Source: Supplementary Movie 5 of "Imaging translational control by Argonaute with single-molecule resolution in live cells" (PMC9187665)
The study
The authors built a reporter mRNA that can be followed as a single molecule in living human U2OS cells while a chosen protein, here Argonaute2 (Ago2), is tethered to it through BoxB stem loops, and measure its translation.

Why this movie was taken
It is a sample long-term track of one reporter mRNA in a cell expressing tetherable Ago2 (λN-EGFP-Ago2); no drug is mentioned. Red: mRNA (JF646 HaloTag-MCP). Green: anti-FLAG Fab (Cy3), binding newly made reporter protein; a green spot on an mRNA reports translation, and finished reporter protein collects in the nucleus. Blue: Ago2. The circle presumably marks the tracked mRNA. Red was filmed on a different camera from green and blue, so small colour offsets may be technical. Total 79.2 min; about 54 distinct frames, so probably about 88 s each (the stated rates look inconsistent). No scale bar; camera pixels are 130 nm, and the stated 0.46 µm frame size seems too small.

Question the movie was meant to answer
How do the translation, Ago2 and mRNA signals at a single reporter mRNA behave over more than an hour?

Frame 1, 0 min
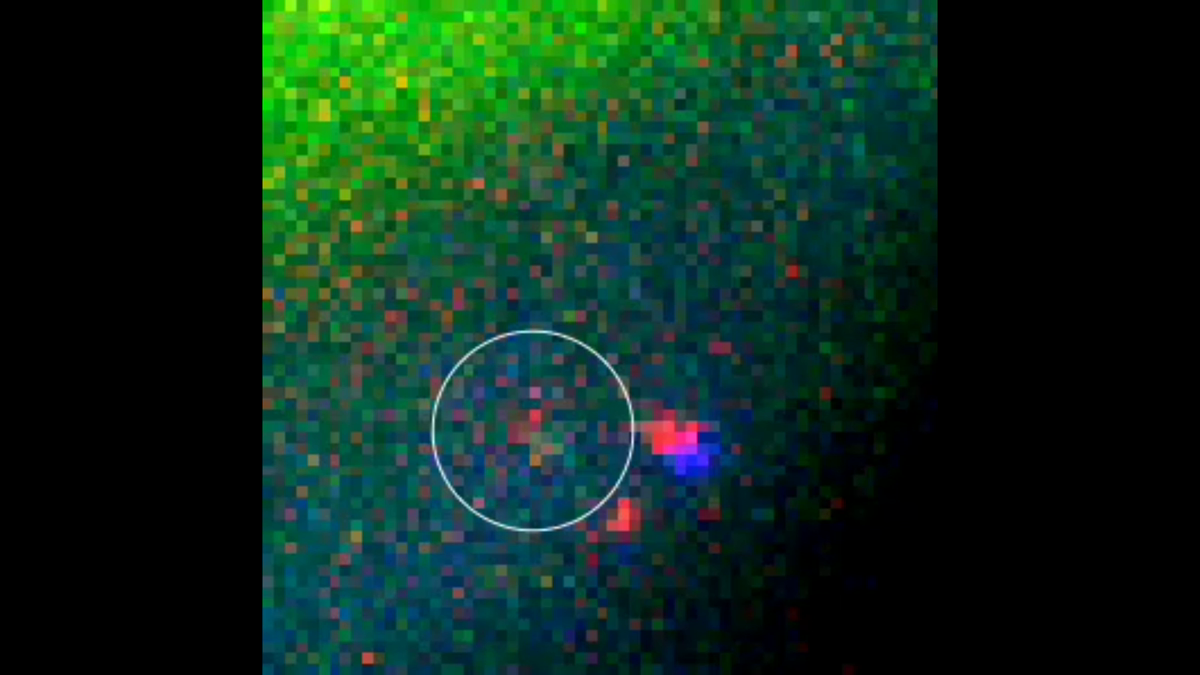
This is the cytoplasm of a living U2OS cell, lying between the probable nucleus, where Fab-bound finished reporter protein collects, and the cell edge, where all signals fade out. Each reporter mRNA carries MCP-labelled stem loops that report its position and BoxB loops that capture λN-Ago2. When ribosomes translate it, FLAG epitopes emerge on the nascent chains and bind Fab, so a Fab spot that stays with an mRNA marks a polysome. In other work, Argonaute brought to an mRNA recruits GW182/TNRC6 proteins and the CCR4-NOT deadenylase, which repress translation and promote decay (PMC11612316). Tethering bypasses the need for a microRNA, so the movie can ask how Ago2 occupancy relates to translation and mRNA persistence on one molecule.

At the start, the circled mRNA carries weak but distinct MCP and a modest Fab spot, with no Ago2. The Fab spot lies about 0.3 µm from the MCP, on the same side as Ago2 lies from MCP on a neighbouring particle, as a fixed camera offset would give. The circled mRNA is therefore probably being translated at a modest level without bound Ago2. About 1.7 µm away toward the cell edge, a brighter mRNA spot partly overlaps a strong Ago2 focus without visible Fab, as expected for a silenced, Ago2-loaded mRNA. Another neighbouring mRNA shows neither Ago2 nor Fab clearly, so lacking Fab does not by itself indicate Ago2 repression.

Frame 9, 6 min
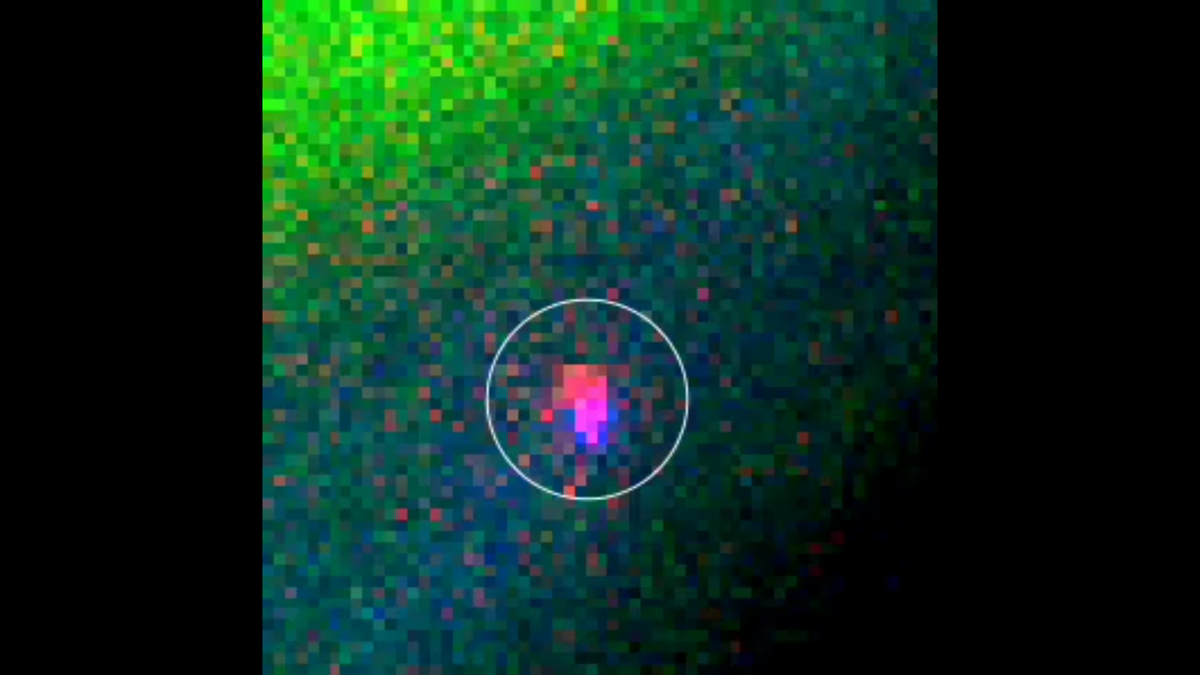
The weakly labelled mRNA and its Ago2-rich neighbour meet, mainly because the neighbour moves in. The gap between them shrinks from roughly 1.7 µm to about 1.2 µm by 1.5 min, 1.1 µm by 3 min and 0.6 µm by 4.5 min, and at 6 min a single elongated MCP signal partly overlaps the Ago2. Diffusion in the cytoplasm could produce this. The tracking circle follows the weak mRNA until 3 min, but by 4.5 min it is centred on the Ago2-bound mRNA while the weak one is still visible as a separate patch beside it. The tracked object therefore probably changes here, before the two signals overlap. Whether they bind or only pass within the resolution limit cannot be told yet.

The Fab spot on the weak mRNA is still clear at 1.5 min, marginal at 3 min and gone by 4.5 min, and no Fab spot marks the meeting focus. Its translation may have fallen before contact, but it never carried a visible Ago2 spot of its own, so this does not show that Ago2 shut it off. In a longer movie from the same study, silenced Ago2-tethered reporters are described as coalescing with other mRNA foci over hours, so merging is plausible. Here, though, MCP and Ago2 intensities at 6 min may simply sum two neighbours.

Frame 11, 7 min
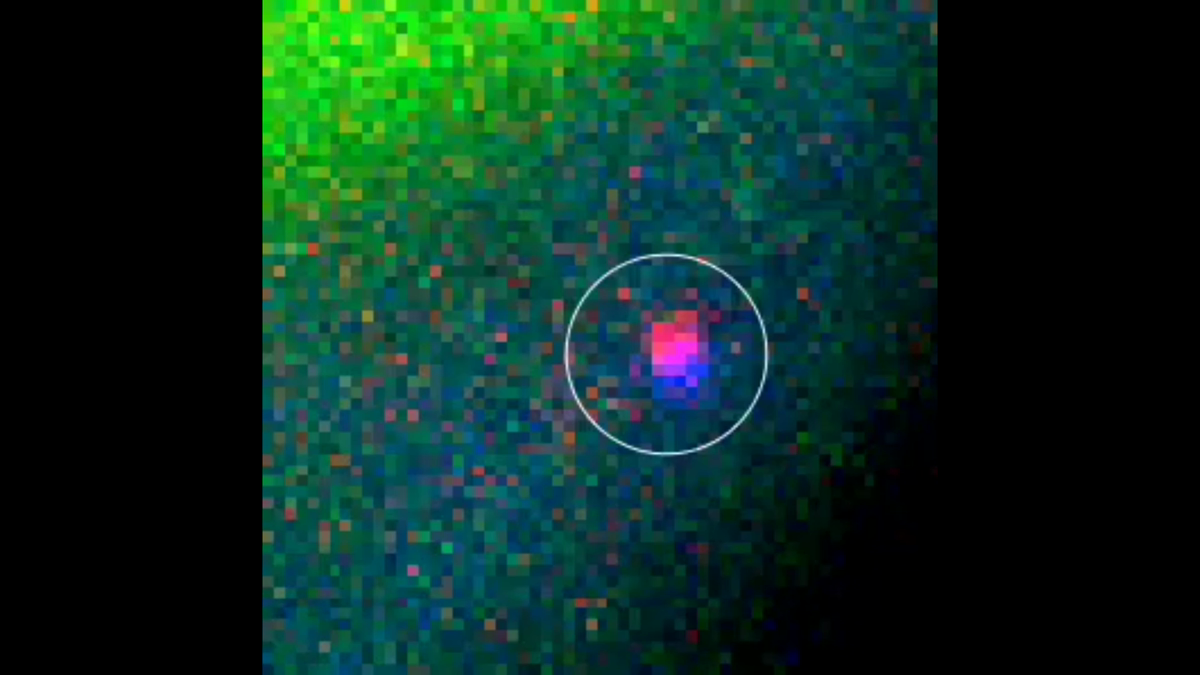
The mRNA and its Ago2 move through the cytoplasm as one particle. Over about a minute and a half, the MCP and Ago2 signals shift together by roughly 1.2 µm, almost entirely along the nuclear border, much farther than any drift of the nuclear or cell boundary. This shared displacement is better evidence for physical association than overlap in one frame, and fits λN-Ago2 held on the BoxB loops. The Ago2 still lies about 0.3 µm to the same side of the MCP, so that gap is probably at least partly camera misalignment.

The MCP signal is now more compact than the elongated shape at 6 min, and faint, diffuse MCP signal remains where the two mRNAs met. The weak mRNA has therefore probably been left behind, and the Ago2-bound particle moves on much as it was before. This speaks against a lasting merger, although the faint signal is only just above background in this frame.

No distinct Fab spot travels with the particle, so translation remains undetectable. That fits Ago2 repression without establishing its cause.

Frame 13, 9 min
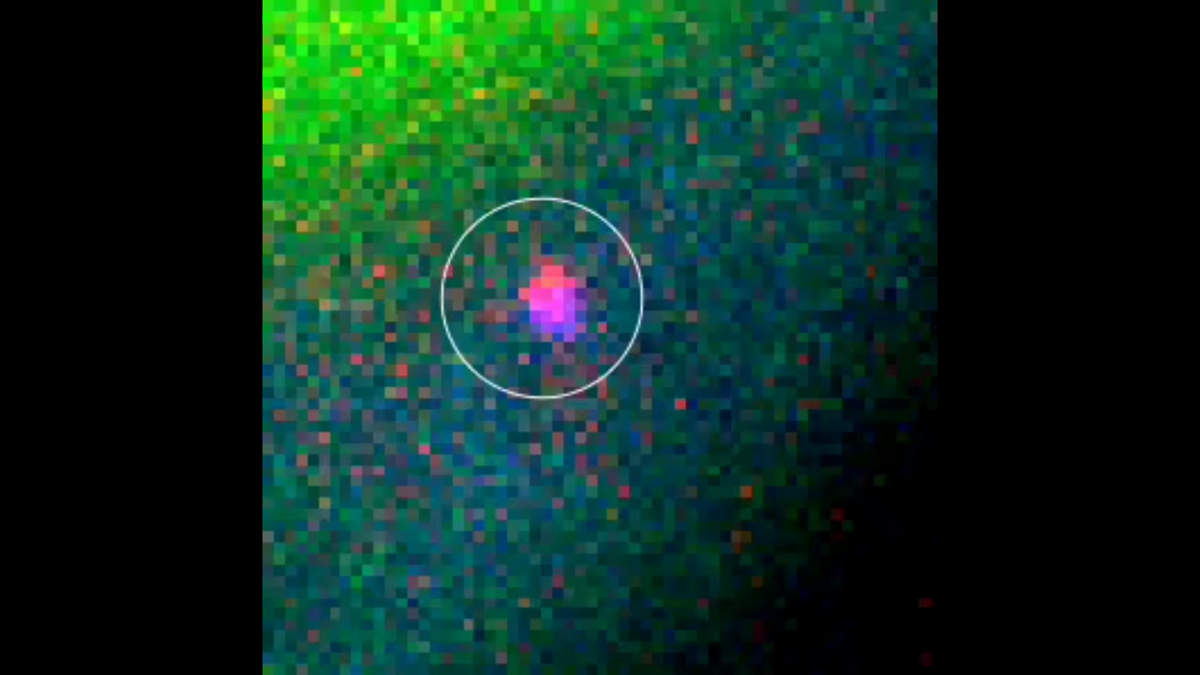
The mRNA and its Ago2 again move as one particle, this time about 1.5 µm obliquely back toward the nucleus in a single sampling step of roughly a minute and a half. The cell and nuclear boundaries shift far less, so this is movement through the cytoplasm. The direction has changed sharply since the previous step, so wandering by diffusion is more likely than steady transport, although brief motor-driven runs between frames would be missed.

Ago2 stays with the MCP through this second large move, strengthening the case that it is bound. Their offset falls slightly to about 0.2 µm; that is only about a pixel of change, too little to show tighter packing or Ago2 loss. A faint MCP patch again lies where the two mRNAs met, now about 1 µm from the particle, as expected if the weak mRNA stayed there.

No distinct Fab spot has appeared. A few pale pixels at the MCP's nuclear-facing side lie opposite the Ago2 offset, whereas Fab and Ago2 share a camera, so renewed translation is not supported.

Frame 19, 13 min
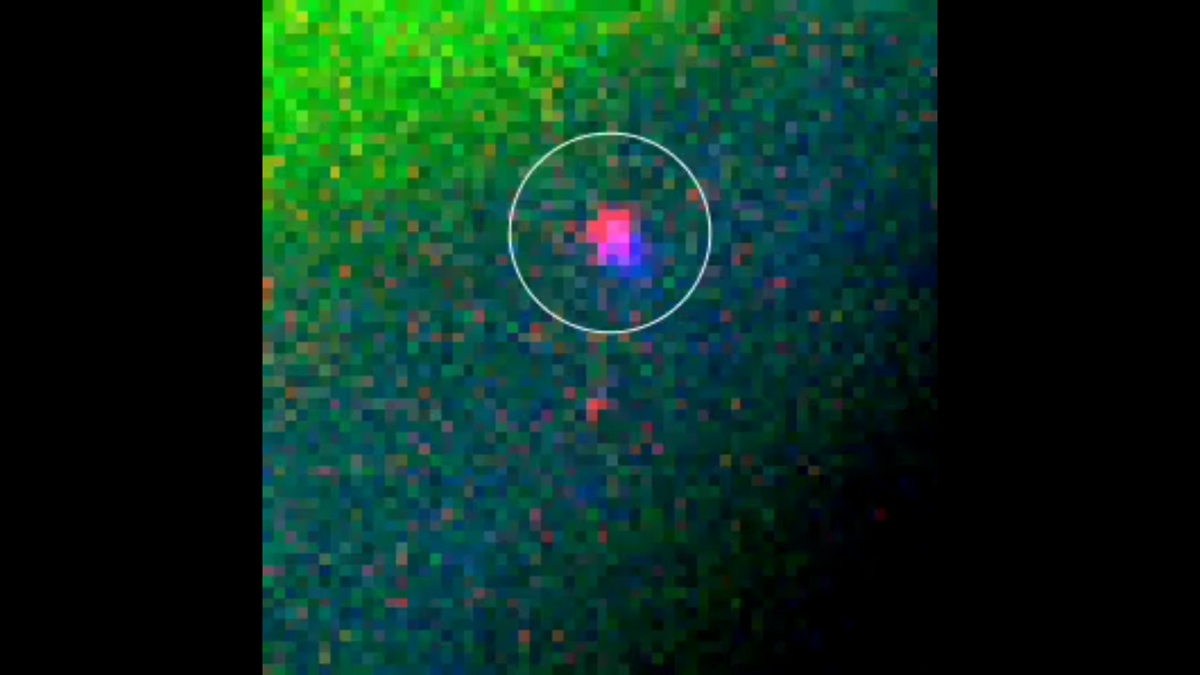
The mRNA is still wandering through the cytoplasm with its Ago2. Three successive steps of about 0.5 to 0.7 µm go mostly along the nuclear border, then outward, then inward again, for a net shift of roughly 1 µm, mostly along the border. Their changing direction favours diffusion over sustained motor transport.

Ago2 follows each step, staying just under 0.3 µm away on the edge-facing side of the MCP. Such persistence fits binding to the BoxB loops, although individual λN-Ago2 molecules could exchange unseen.

No distinct Fab spot travels with the particle, and the earlier hint at its nuclear-facing side is gone, so translation remains undetectable.

A weak MCP patch without clear Ago2 or Fab is now seen in every frame about 1.3 to 2 µm from the particle. It stays within about 0.4 µm of the place where the two mRNAs met at 6 min, so it is probably the weak mRNA that was circled at the start. It no longer shows Fab, which suggests that it is not translating detectably either, without visible Ago2. The two mRNAs therefore most likely passed close together and separated rather than merging.

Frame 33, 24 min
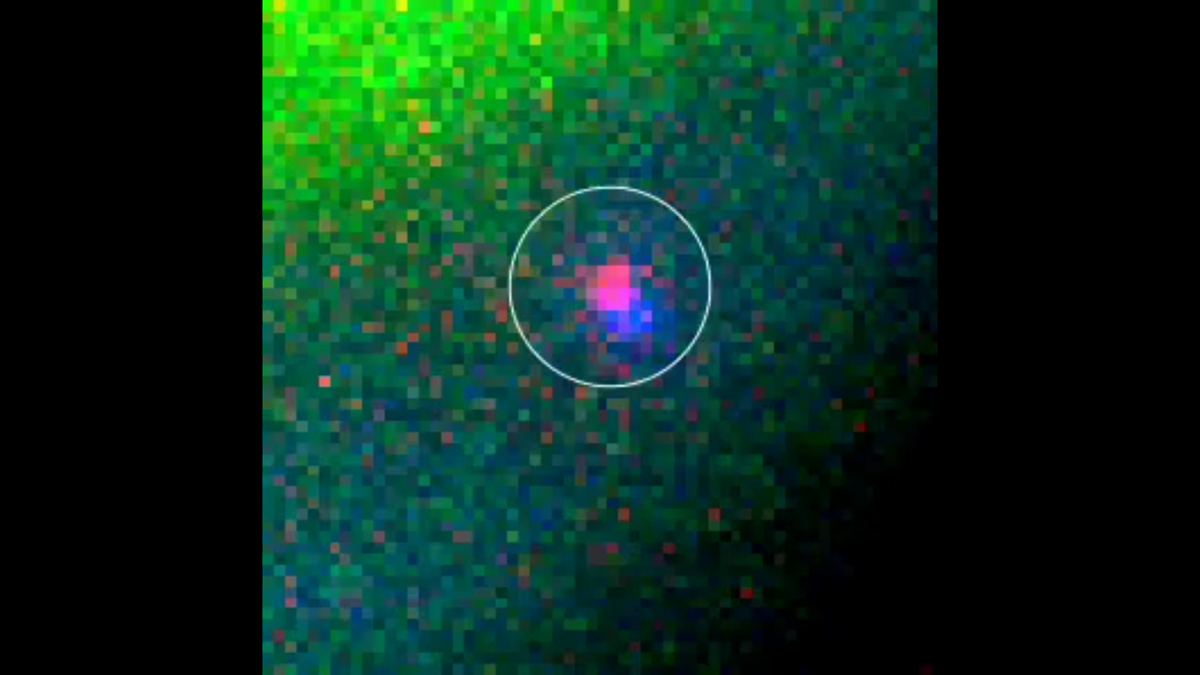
The mRNA still carries its Ago2 and remains without detectable translation, now 24 min into the track. Its movement is uneven: it takes steps of about 0.2 to 1 µm until 21 min, jumps roughly 2.2 µm along the nuclear border by 22 min, then moves about 0.9 µm outward and part of the way back, for a net shift of only about 0.65 µm. This wandering fits a particle slowed by crowding or transient anchoring and occasionally released, though a brief motor-driven run could also produce the jump. Its effective diffusion coefficient over these intervals is roughly 0.003 µm²/s. In other work, single β-actin mRNAs move at about 0.1 to 0.4 µm²/s over much shorter intervals (PMC4764586), so this mRNA may belong to a larger assembly or be tethered.

Ago2 follows even the jump, on the same side of the MCP and still distinct at 24 min. No Fab spot joins them, consistent with sustained repression without obvious mRNA loss.

The weak MCP patch near the early meeting place recurs until about 18 to 20 min, then is no longer distinct; it may have left focus or decayed.

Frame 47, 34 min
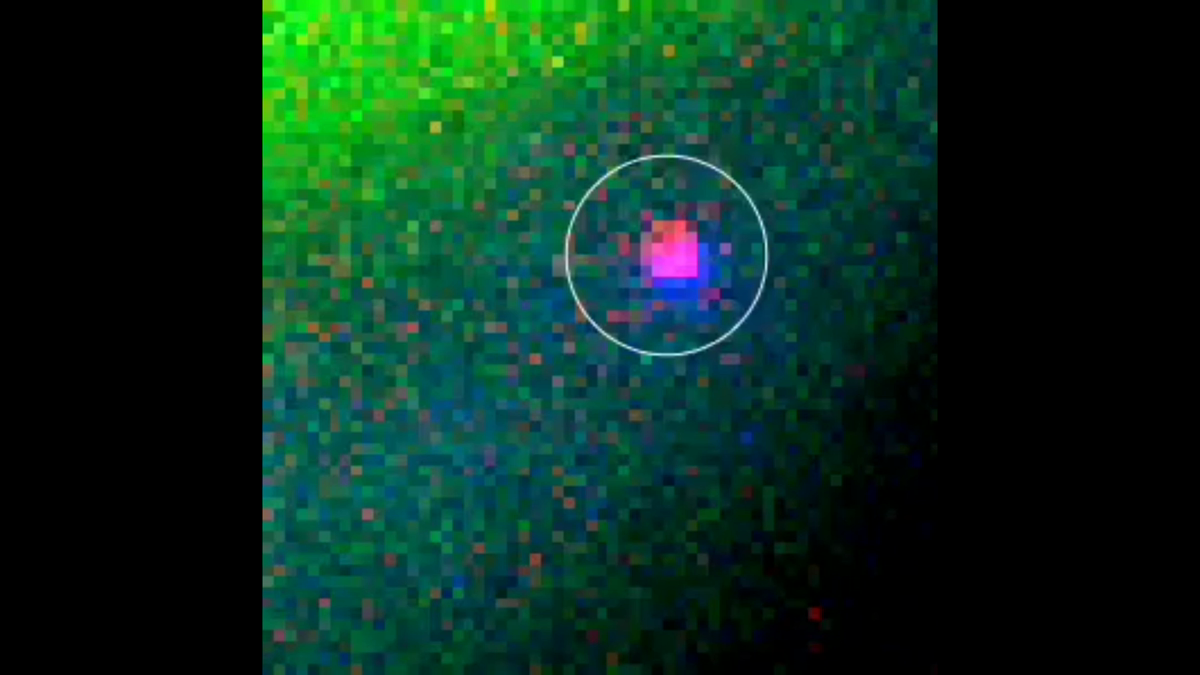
The mRNA is still held with its Ago2 and still shows no clear translation at 34 min. MCP is compact and dimmer at 31 to 33 min but strong again a frame later. Focus or motion could cause such a dip, and the recovery gives no sign of lasting mRNA loss. In other work the CCR4-NOT complex can repress translation without removing the poly(A) tail (PMC9166816), although a let-7 reporter was deadenylated before repression was measurable (PMC2728509). An mRNA can therefore stay silent yet intact, and MCP cannot show whether its tail has shortened.

Ago2 spreads into a larger, stronger focus from about 27 min, with a dip at 31 to 33 min, while MCP does not rise steadily with it. More λN-Ago2 may have joined the BoxB loops or the surrounding assembly, though defocus could contribute.

The particle slows to about 0.2 to 0.3 µm per step between 27 and 30 min, moves about 0.65 µm toward the nucleus by 31 min, slows again, then moves 1.1 µm along the border by 34 min. Net displacement is only about 0.8 µm. Ago2 follows on the same side.

The overlap looks slightly paler at 33 min, but no Fab spot persists, so this is not evidence of a translation burst.

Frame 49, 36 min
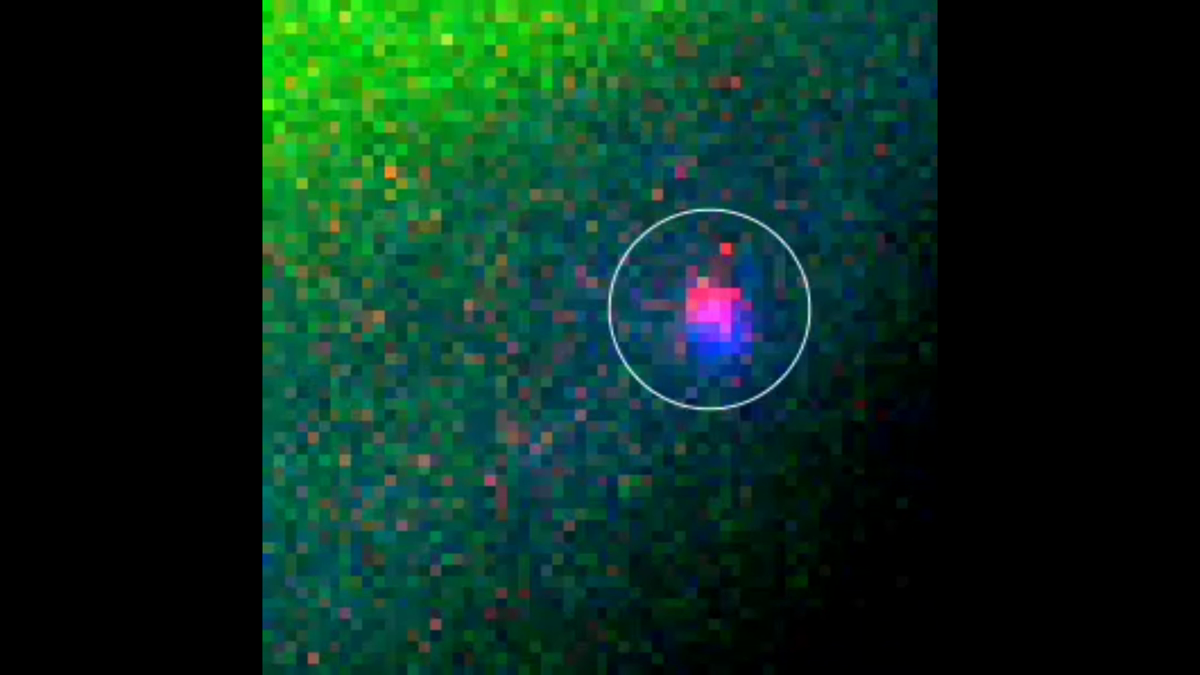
The silenced mRNA continues its constrained wandering, now stepping about 0.8 µm outward toward the cell edge in one sampling interval, while the nuclear and cell boundaries move much less. This undoes much of the recent inward drift, so the particle seems to explore a limited cytoplasmic zone rather than being carried steadily in one direction.

Ago2 makes the step with the MCP, still about 0.3 to 0.4 µm to its edge-facing side. Slightly more Ago2 lies clear of the MCP than before, but by only about a pixel, too little to suggest that the tether is loosening. Both signals remain strong, so there is no sign of mRNA decay or lasting Ago2 loss.

The few warmer-toned pixels on the MCP's nuclear-facing side at 34 min have mostly gone, and no Fab appears over the Ago2. Translation therefore remains undetectable, consistent with continued repression without proving that Ago2 causes it.

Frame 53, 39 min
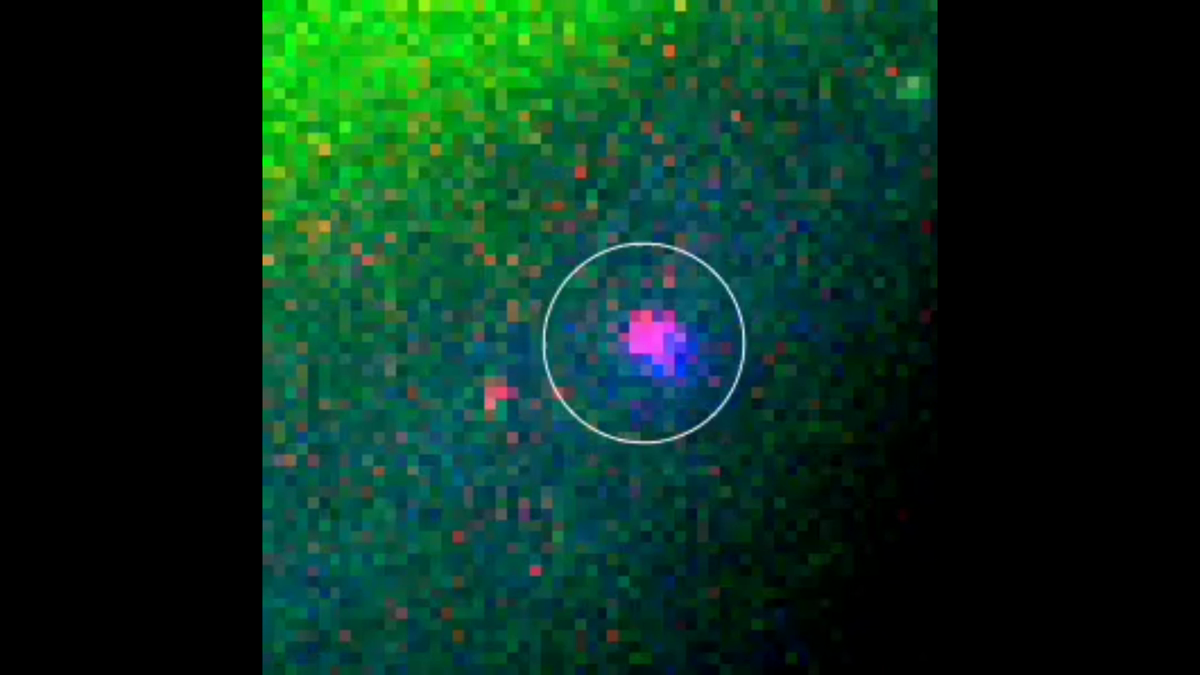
The silenced mRNA keeps wandering within its cytoplasmic zone, stepping about 0.7 µm along the nuclear border and then only 0.25 µm toward the nucleus. The slower second step fits the same uneven motion, and Ago2 follows both steps, about 0.2 µm to the edge-facing side of the MCP. Ago2 overlaps the MCP more at 39 min, but its own signal is undiminished. MCP stays strong, so the mRNA shows no sign of decay, and no Fab spot rides with it.

A small, compact Fab spot appears about 4 µm farther along the cytoplasm, roughly midway between nucleus and cell edge. It stands well above the background, so it is a real focus of nascent or finished reporter protein. A weak MCP-like signal lies beside it at an offset similar to that between MCP and Ago2, so it could be a translating mRNA, but one frame cannot exclude mRNA-free protein. Either way, Fab can reveal foci in this region, which makes its absence from the tracked mRNA more meaningful.

Another small but clear MCP spot lies about 1.9 µm from the particle without clear Ago2 or Fab. It is probably a second mRNA that has come into focus.

